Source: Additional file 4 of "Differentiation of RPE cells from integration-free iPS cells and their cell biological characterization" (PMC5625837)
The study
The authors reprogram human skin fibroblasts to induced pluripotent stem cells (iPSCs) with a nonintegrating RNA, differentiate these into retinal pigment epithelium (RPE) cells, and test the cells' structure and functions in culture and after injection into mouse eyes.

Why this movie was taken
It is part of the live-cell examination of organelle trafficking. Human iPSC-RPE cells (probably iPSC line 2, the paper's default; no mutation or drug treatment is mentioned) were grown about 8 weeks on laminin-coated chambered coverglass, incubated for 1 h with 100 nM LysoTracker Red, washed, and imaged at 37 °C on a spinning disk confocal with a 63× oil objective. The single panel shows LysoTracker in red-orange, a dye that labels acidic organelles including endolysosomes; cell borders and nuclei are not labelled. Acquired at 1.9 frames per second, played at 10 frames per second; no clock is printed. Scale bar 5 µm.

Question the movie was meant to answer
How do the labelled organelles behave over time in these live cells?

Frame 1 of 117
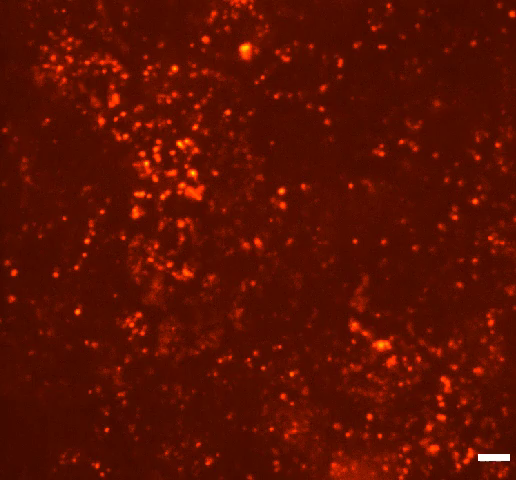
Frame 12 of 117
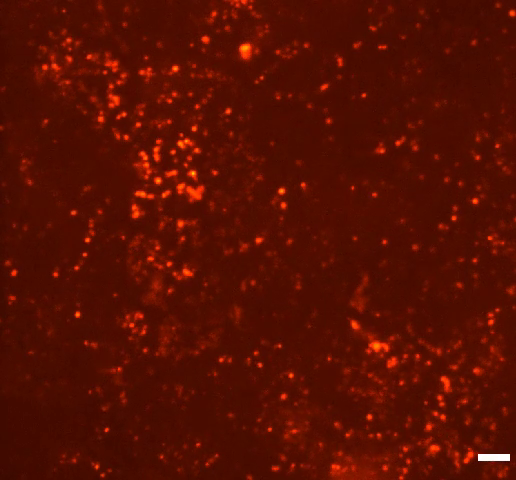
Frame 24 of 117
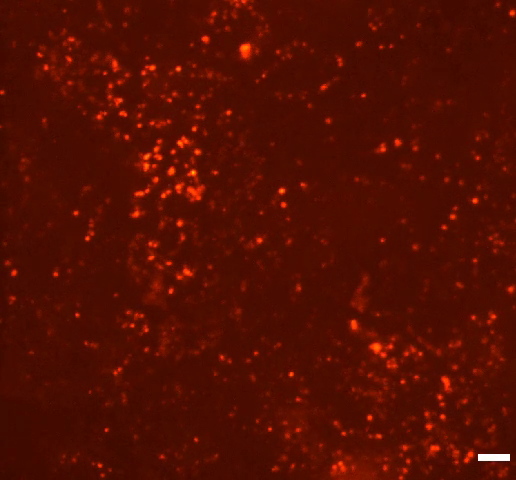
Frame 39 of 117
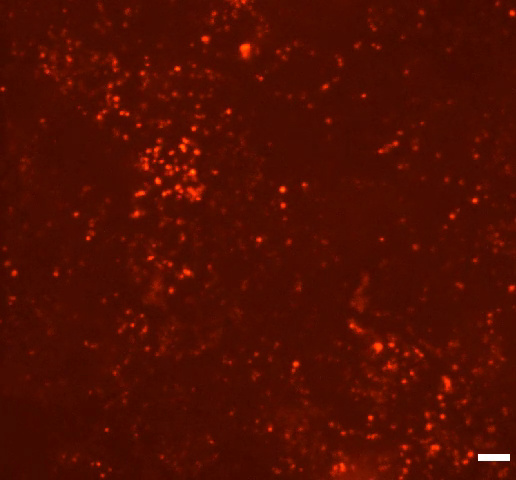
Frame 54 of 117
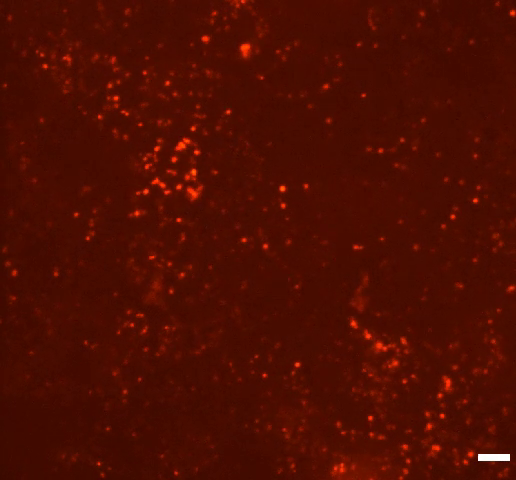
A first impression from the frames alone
A second out-and-back trip, with a stop of roughly 50 s, that the notes missed. Seen: the lone endolysosome that ran toward the row by about frame 12 stays at nearly one spot through about frame 107. A faint spot then lies progressively outward in frames 110 and 113, about 1.7 µm back along nearly the same line and close to where the inward run began. It is gone by frame 117. The notes recorded only one reversal. The other returning organelle also moved outward from the dense group, in frames 99-107. Inference: long-lived parking on one track with later motor switching would give two inward-then-outward trips; a tethered or swinging microtubule could too. The late signal is faint and identity across the stop is inferred from the sampled frames.

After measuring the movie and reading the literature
Acidic organelle parks, then retraces its path
In one living human retinal pigment cell movie, one acidic organelle made a short run, stopped for about 50 seconds, then ran back along nearly the same line and disappeared close to where its run had begun.

What cannot be tested comes first: the movie has no microtubule label, no motor inhibition and no depth series, and the paper has no second movie. The motion is seen; its cause is inferred. The claim covers one organelle.

Endolysosomes in polarised RPE move on microtubules that run horizontally near the apex and vertically near the base. The first reader saw one organelle come in, stop and seemingly go back, but feared that the late spot was faint and might be another organelle.

At full frame rate the event is clear. The organelle runs in during frames 8-13, parks from about 14 to 109 (~50 s), runs out 1.7 µm during 109-113 and is undetected by 116. A whole-field tracker links it in every frame from 1 to 115, and no other track comes within 2.0 µm while it is parked. Signal to noise is 24-30 in frames 110-112. Neighbours stay still during the outbound run, and frames are not replayed.

The departure is 9° from the arrival side, and both runs are fast, about 0.7-1.1 µm/s. The match is near, not exact. The outer ends differ by ~0.3 µm, the parked organelle crept, brightness tripled early in the inbound run but fell only at the very end of the outbound one, and the spot did not steadily widen as it faded. Leaving the focal plane remains the simplest account of its loss, because neighbours keep their brightness and the paper shows another organelle doing so, but it is not demonstrated.

I favour motor-driven runs with a reversal on one track or bundle, ~70%. A neighbouring microtubule of opposite polarity would look much the same.

Do long-parked organelles generally go back? Counting each track once, 9 of 13 did after stops of at least 15 frames, and 4 of 4 after at least 30, target included; no setting was significant. No rule is claimed.

The paper reports speeds and vertical movement, and tracks 20-40 s; I found no stops or reversals described. Elsewhere, endolysosomes pause and reverse at microtubule intersections, with pauses of 3.8-5.9 s where they passed, and purified vesicles reverse after a median 5.2 s. Bidirectional movement in RPE is established. This is an unusually long and clear example of known behaviour. Labelled microtubules with volume imaging would decide whether one track was used.

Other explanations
1. Return on a neighbouring microtubule of opposite polarity, same motor type: ~17%. For: ~0.3 µm offset and unequal brightness profiles. Against: nothing decisive.
2. The track swings or slides with the organelle attached: ~8%. For: creep while parked. Against: motion lies along the line and neighbours are quiet; a single sliding microtubule is not excluded.
3. Different organelle swapped in during frames 6-115: <2%. One spot in every frame, including between the two ends. For frames 1-5 alone, a second organelle sinking as the target rises is possible, ~25%.
4. Drift, bleaching, encoding or splice: <1%.
5. Loss of dye or acidity at the outer end instead of leaving the plane: affects only the final disappearance, ~15%. For: no steady widening on exit. Against: fading begins on reaching the place where the inbound run began.

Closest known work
All opened at passages, not read in full.
Nearest: PMC5482975: endolysosomes 'pass, pause, switch or reverse direction' at microtubule intersections; ~25% change depth along the track; pauses at intersections they then pass average 3.8-5.9 s. Same: pausing, reversing, 3D motion. Differs: tracks are visualised; ours lasts ~50 s and no track is seen.
PMC10662051: purified vesicles with dynein and kinesin-3; 81% of 145 reversals follow a pause, median 5.2 s (IQR 14.5 s). Same sequence; in vitro.
PMC8930850: bidirectional organelle movement on microtubules in RPE. Same tissue; no parked return in the passages.
PMC10645962: cargo slows, stops and turns around, by opposite motors on the same track or by another route.
PMC7873188: ~5% reversals at microtubule ends, not correlated with pause time.
PMC8316374: SNX19 ties endolysosomes to the ER, a possible hold. PMC12937800: pauses up to 80% of travel time.
Left as new: only the combination of a long (~50 s) stop, near-exact return and exit at the start point, seen once in an RPE cell.

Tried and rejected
Spot swap, drift, repeated or reversed frames and bleaching: tested and rejected.
A rule that long-parked organelles leave the way they came: not supported. A first census gave 5 of 5, but counting each track once gave 9 of 13, 4 of 4 or 15 of 27 depending on thresholds, never significant; some tracks lie in crowded areas.
Exact mirror in brightness: rejected as measured.
A neighbour-drift script crashed partway and was redone.

